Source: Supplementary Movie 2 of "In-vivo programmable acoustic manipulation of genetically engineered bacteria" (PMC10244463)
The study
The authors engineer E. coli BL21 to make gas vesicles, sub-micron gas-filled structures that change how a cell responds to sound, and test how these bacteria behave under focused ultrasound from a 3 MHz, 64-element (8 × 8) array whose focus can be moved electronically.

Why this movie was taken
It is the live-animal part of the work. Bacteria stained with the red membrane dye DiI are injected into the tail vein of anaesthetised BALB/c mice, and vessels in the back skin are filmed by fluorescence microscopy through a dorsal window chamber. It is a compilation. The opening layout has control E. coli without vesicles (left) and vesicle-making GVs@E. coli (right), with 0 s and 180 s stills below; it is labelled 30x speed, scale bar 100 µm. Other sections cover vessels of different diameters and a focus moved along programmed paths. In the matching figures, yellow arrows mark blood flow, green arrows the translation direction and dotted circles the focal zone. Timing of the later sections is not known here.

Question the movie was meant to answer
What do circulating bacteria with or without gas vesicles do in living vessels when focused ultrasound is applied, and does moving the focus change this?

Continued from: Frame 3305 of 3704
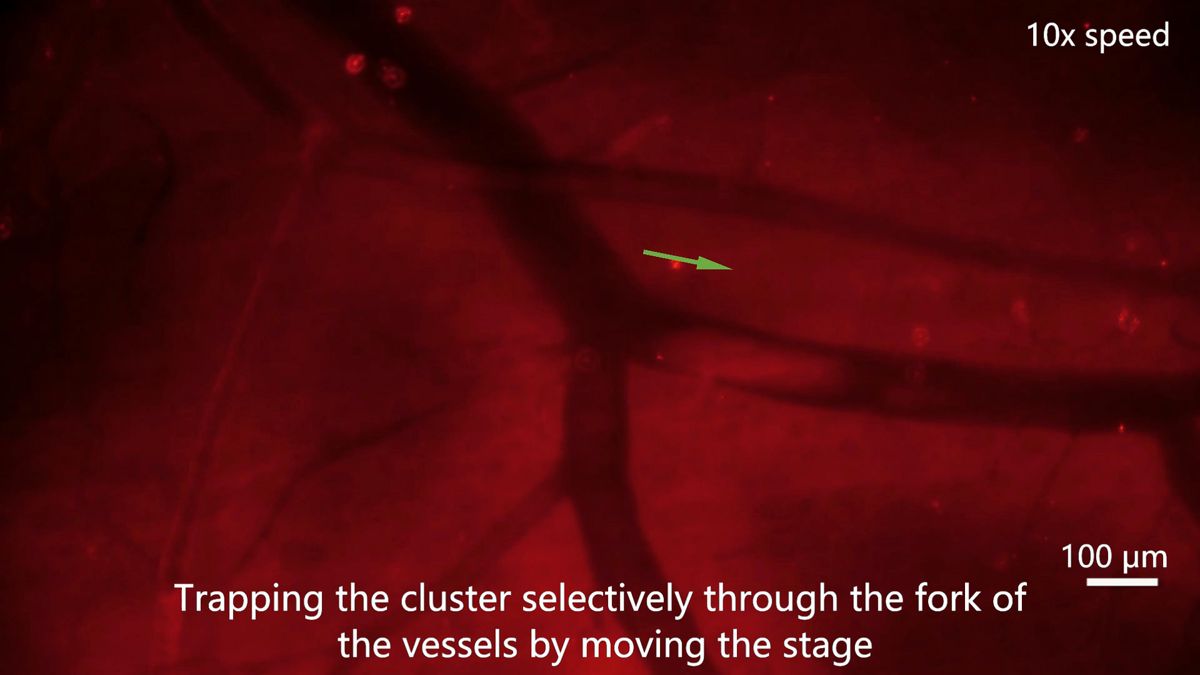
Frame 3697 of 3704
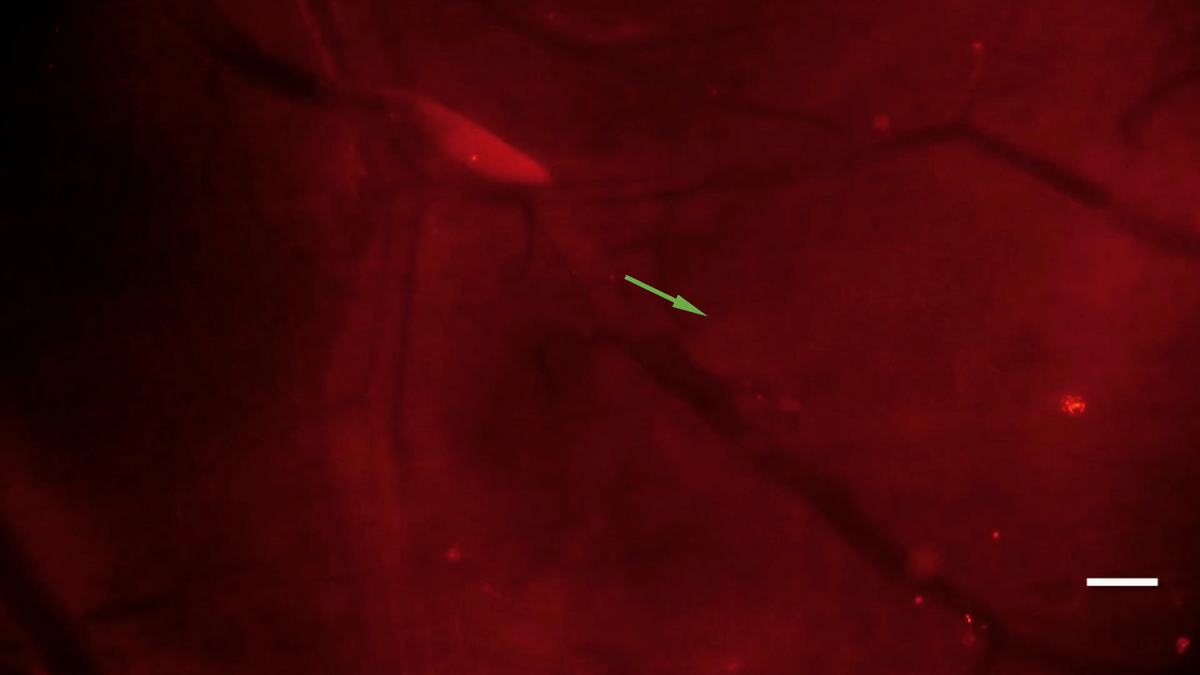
The gas-vesicle bacteria are now towed along the branch, held at a second fork and drawn into its narrower, angled branch. The loose cluster keeps nearly the same place in view while the first fork slides away, which confirms trapped cells rather than stained tissue. At the second fork the mass lingers, about 0.3 mm long, while faint label appears in the straight-on branch: strays, or cells held at the field's edge.

Once the stage moves along the angled branch, the lumen there fills with dense signal and the parent vessel darkens again. The mass then passes beneath a crossing vessel, and blood refills the lumen behind it. Its signal looks stronger in this narrower branch, probably because the wall confines the cells, but it ends only about 0.2 mm long with a tapered front, so some may have been shed.

Unlike the electronically steered fork, an angled branch here receives a dense cluster. Flow is unmarked and release is not shown.

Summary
Blood drags suspended bacteria through the skin vessels, while focused ultrasound pulls on the compressible, gas-filled cells. Where acoustic force outweighs drag, circulating cells collect into a DiI-bright mass. In the opening pair (30x; stills at 0 and 180 s), a patch appears in the GVs@E. coli branch by frame 265, while the control lumen stays dark. By frame 617, bacteria have gathered in all four vessels labelled 110 to 200 µm. At frame 681, a cluster about 0.45 mm long forms. It travels, stops and reverses with the focus through frame 1257, and blood clears it around frame 1265, after switch-off. At a fork, clusters shift with the focus and are released by frame 1897, draining through the angled branch. Two masses move toward and away from each other in one vein and weaken over repeated sweeps (frames 1905 to 2785). With stage movement, bacteria keep near the focus while tissue slides past (frames 2905 to 3305), and a smaller cluster enters an angled branch by frame 3697.

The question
The movie answers partly. Gas-vesicle bacteria gather under ultrasound and moving the focus moves them: this is clear in frames 681 to 1265, where crossing vessels stay put, clusters reverse, and switch-off releases them. The washout direction implies that the final tow was upstream. Frames 1905 to 2785 show two separately moving masses; frames 2905 to 3697 support relative transport by stage movement. The comparison with plain bacteria is weaker. It rests on one vessel pair (frames 97 to 265) with different branching and flow, no visible ultrasound label, and no moving-focus control. Branch steering is selective and partial: at the first fork a focus sent along the angled outflow branch drew in only haze. Flow is often unmarked, and diameter effects are not isolated.

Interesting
First, clusters often have a sharp end and a grainy, fading end; frame 1265 places the fading end downstream. Between frames 1905 and 2785 the second mass brightens whenever the first pales. Upstream capture may balance downstream shedding, with one trap catching what another loses. I am moderately confident. Tracking single bacteria labelled in two colours, alongside red-cell velocity, would test this.

Second, dense clusters wash out with no obvious plug or wall coating (frames 1265 and 1897), so brief packing may not cause firm adhesion or clotting. Visible clearance is fairly certain, but sparse adhesion or endothelial injury would be missed. Varying hold time, then imaging platelets, fibrin, leakage and tissue bacteria, would test it, as would measuring flow around the mass.

Third, a bright speck crept about 0.3 mm along the wall before frame 2905, at roughly 15 to 20 µm/s, far slower than washout. Leukocytes roll at about 33 µm/s on average in mouse muscle venules [PMC3102115], so it could be a rolling leukocyte that has taken up bacteria or dye, suggesting that immune cells compete for the injected bacteria. My confidence is low. Labelling neutrophils and monocytes, using genetically fluorescent bacteria and blocking P-selectin would test it.

